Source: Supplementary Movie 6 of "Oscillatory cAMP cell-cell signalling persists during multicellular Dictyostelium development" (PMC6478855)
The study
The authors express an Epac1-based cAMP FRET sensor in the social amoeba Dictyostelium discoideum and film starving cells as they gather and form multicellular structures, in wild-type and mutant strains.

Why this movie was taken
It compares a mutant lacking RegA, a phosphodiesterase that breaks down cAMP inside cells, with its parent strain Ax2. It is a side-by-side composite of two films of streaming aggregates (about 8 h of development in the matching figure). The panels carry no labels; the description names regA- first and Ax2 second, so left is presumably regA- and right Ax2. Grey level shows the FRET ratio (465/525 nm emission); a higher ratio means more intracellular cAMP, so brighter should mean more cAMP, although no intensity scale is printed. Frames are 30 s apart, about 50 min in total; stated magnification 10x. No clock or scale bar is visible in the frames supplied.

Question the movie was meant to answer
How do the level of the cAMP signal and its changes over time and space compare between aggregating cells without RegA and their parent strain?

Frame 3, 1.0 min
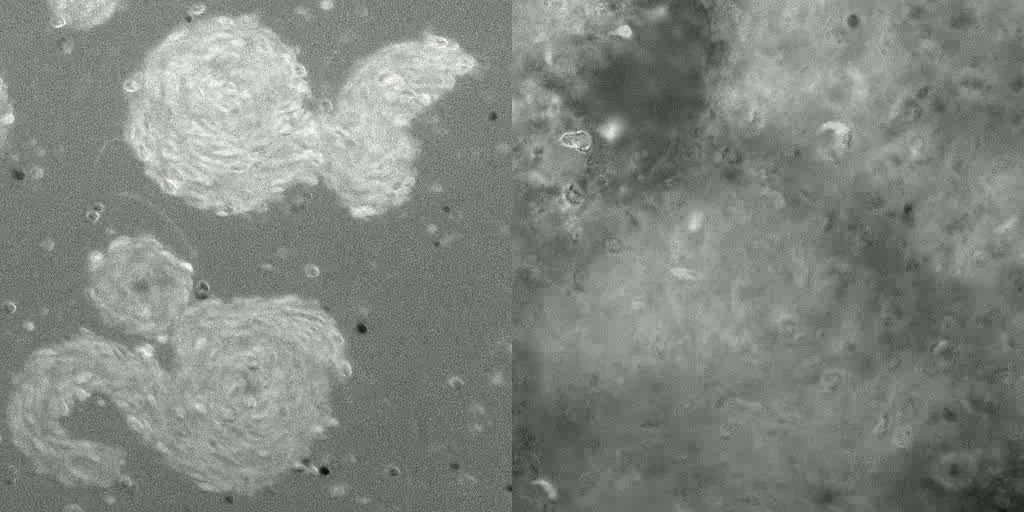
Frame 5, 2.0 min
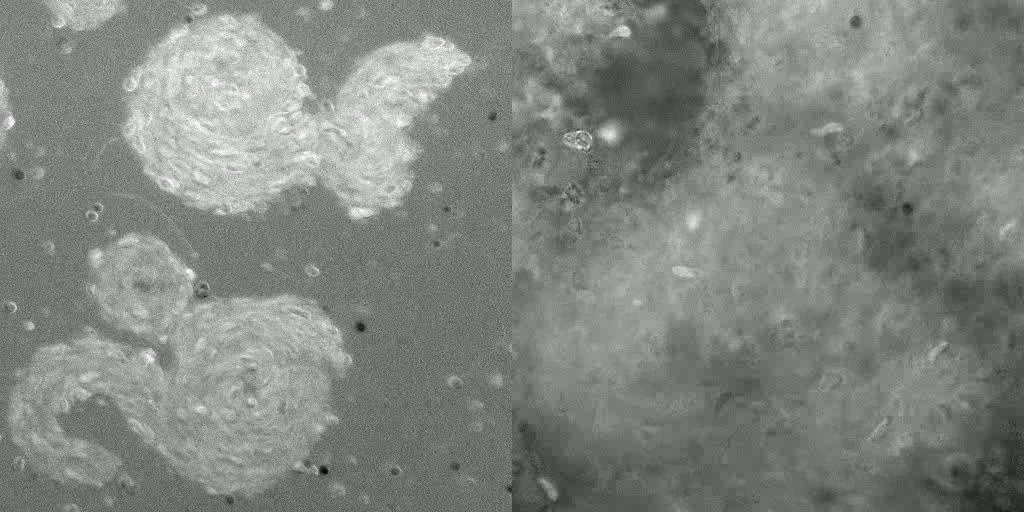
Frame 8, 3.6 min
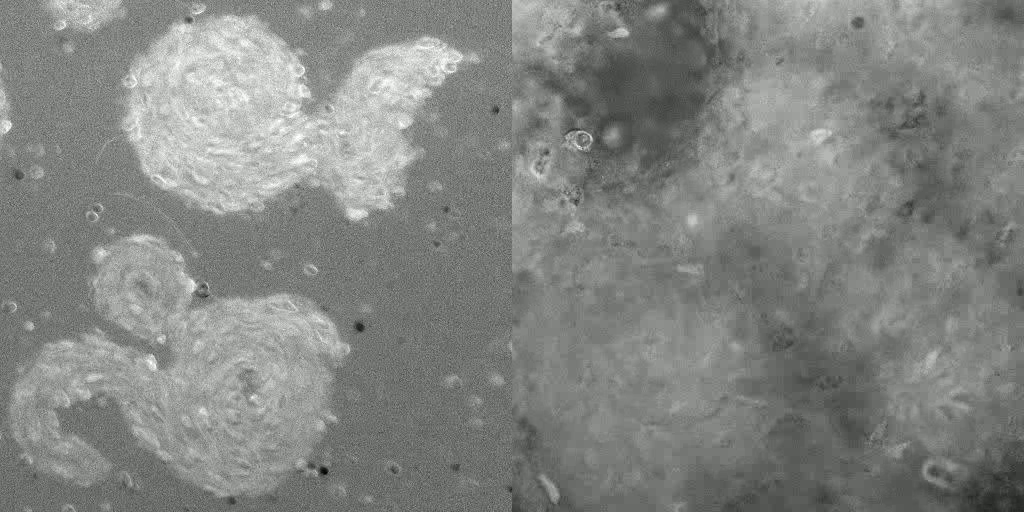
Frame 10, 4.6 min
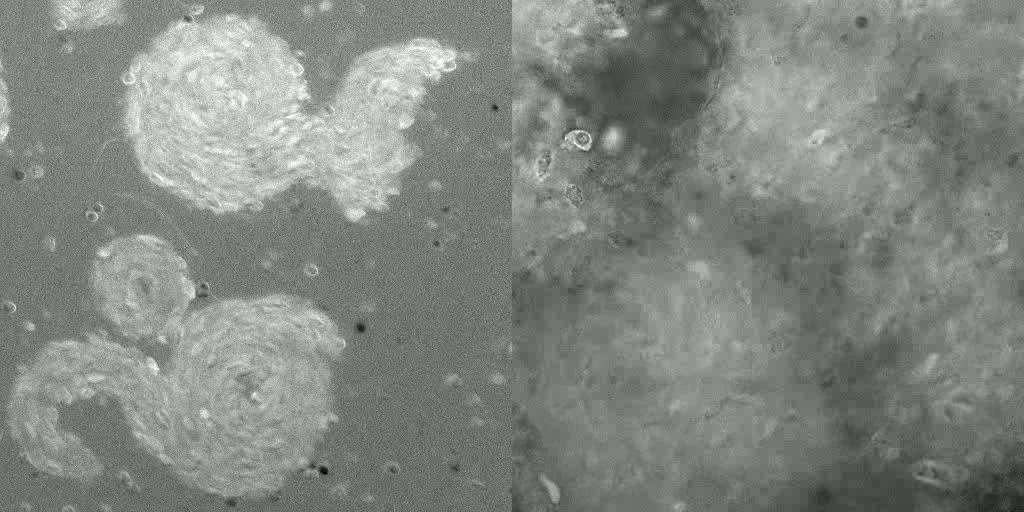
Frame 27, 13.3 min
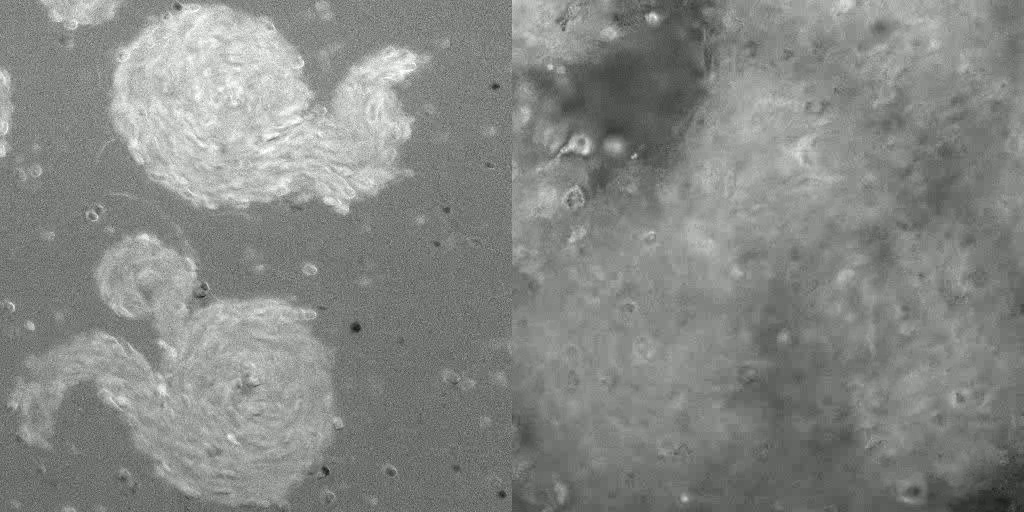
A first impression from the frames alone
Weak ratio wave turns against the cells in two regA- mounds of opposite handedness. Earlier frame-by-frame notes found cells circling clockwise in the upper mound and counterclockwise in the lower, at about 3 to 5 degrees a minute. In each, a faint ratio ripple turned the other way about ten times faster. The contact sheets confirm the circling texture, but the ripple is too weak to see there by eye. A pattern carried by the cells would turn with them, so inference favours a relayed cAMP wave that cells crawl into. If so, cells without RegA still lower cAMP within minutes, and the residual route (secretion, ACA adaptation, another phosphodiesterase) is unidentified.

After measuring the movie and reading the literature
Multi-armed cAMP-sensor spirals counter-rotate in two regA- mounds
In both large slime-mould mounds lacking the cAMP-degrading enzyme RegA, in one film, the cAMP-sensor signal forms a spiral of about three arms that turns against the circling cells roughly ten times faster than they move, a wave form already described for aggregates without this mutation.

The decisive tests, raw donor and acceptor channels, a cAMP-blind sensor and caffeine in this mutant, cannot be run from the files. What follows is what the ratio movie shows.

A starving Dictyostelium mound is an excitable tissue: cells release cAMP when they sense it and crawl toward its source. If the wave circles, cells should circle the other way. The first reader suspected this in mounds lacking RegA, the enzyme that destroys cAMP inside cells.

The pattern is there in 2 of 2 large mounds. Cells turn clockwise in the upper and counterclockwise in the lower throughout. Unwrapping each mound into angle against time gives a ripple of the opposite sense, separate from cell texture and absent from background. It is a curved multi-armed spiral running outward. The lower mound has two arms to about 20 minutes and three from 24. The upper has about three, but its count depends on the chosen centre, and before 10 minutes it is weak. A third, small mound shows no counter-wave.

Cells cannot be carrying this pattern. That it is relayed cAMP is inferred. Cell speed is modulated by wave phase above a mirrored null, though irregularly. A density wave mixing with background remains possible: ripple tracks contrast in the upper mound, as mixing predicts, but anti-tracks it in the lower. The authors warn of sensor saturation. How these cells lower cAMP is untested here.

The paper reports the small, fast regA- oscillation from one spot, and multi-armed spirals only for another mutant. The nearest paper I opened shows the same architecture without this mutation: three arms, a ten-minute turn, a 3.3-minute wave period. What is left is the mutant case, one arm-gain event, and counter-rotation measured in the same mounds.

I first read the short regA- period as a product of arm number. The lower mound fits: local period falls from 3.5 to 2.7 minutes when it gains an arm. But the period then drifts to 3.0 with three arms still present, one-armed spirals elsewhere in the paper are as quick or quicker, and the paper's mounds span about 2.4 to 4.5 minutes. So the claim narrows: RegA is not needed for multi-armed spirals, and the Fig. 3 period comparison pairs a multi-armed mound with a one-armed Ax2 field. Arm counts in the authors' other regA- experiments, against size-matched Ax2 mounds, would settle it.

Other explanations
1. Density or optical wave leaking into the ratio, because background ratio is lower than the mound's: about 10%. For: light-scattering waves accompany cAMP waves; amplitude correlates with contrast in the upper mound, r = 0.36. Against: the correlation is reversed in the lower mound, r = -0.26, n = 85, and amplitude per unit contrast is 0.031 upper against 0.048 lower where uniform mixing predicts equality; texture variance changes by only a few percent with phase. Neighbouring samples are not independent. Not excluded.
2. Uncoupled oscillators with a fixed phase gradient, no relay: about 3%. Integer winding over many radii and its 2 to 3 change argue against it without proving relay.
3. Dipoles from cells moving between exposures: about 1%. They should average out and turn with the cells.
4. Stage drift, lamp flicker, playback or aliasing: below 1%. Two opposite rotations in one frame, no background peak, and 0.34/min is far below the 1/min Nyquist limit.

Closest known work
Nearest opened: PMC10027319 (eLife 2023). Aggregates pass from a one-armed to a three-armed cAMP spiral; three-armed rotation period 10.1 min, wave period 3.3 min; one-armed rotation 3.4 min. It already states that more arms with slower turning keep local frequency the same. Same: arm number, slow arms, short local period. Left as new: occurrence in regA- cells, a 2 to 3 arm step in 1 mound, and measured counter-rotation of cells in the same mounds (a search of that paper for 'counter', 'opposite direction' and 'clockwise' found no match).
PMC3783435 (passages opened): circular cell movement in mounds of either sense, citing armed spirals as the cause.
PMC6345914 (passages opened): rotational cAMP waves in a loose mound.
PMC6478855, the source: multi-armed spirals in another mutant.
Siegert & Weijer 1995, not opened, cited by PMC10027319 for multi-armed spirals in aggregates; it may also report counter-rotation, which I could not check.
PMC13710842 (abstract only): multi-armed spirals of migrating chemotaxis-deficient cells, a different mechanism.

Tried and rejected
Smoothed difference images: texture swamps the wave. Automatic segmentation failed for the upper mound; centres came from PIV. First winding analysis locked onto the 0.22/min band edge and was discarded, redone with a 0.25/min floor. Upper-mound 3 to 4 arm change not trusted. 'Arm number explains the short regA- period' withdrawn as a general claim. Ax2 panel cell rotation: none measurable. Movie 8: third mound does not rotate measurably. Small regA- mound: no counter-wave resolved. A wrong-axis check line in a check is ignored. In checks and 40 cell speed differs by method.

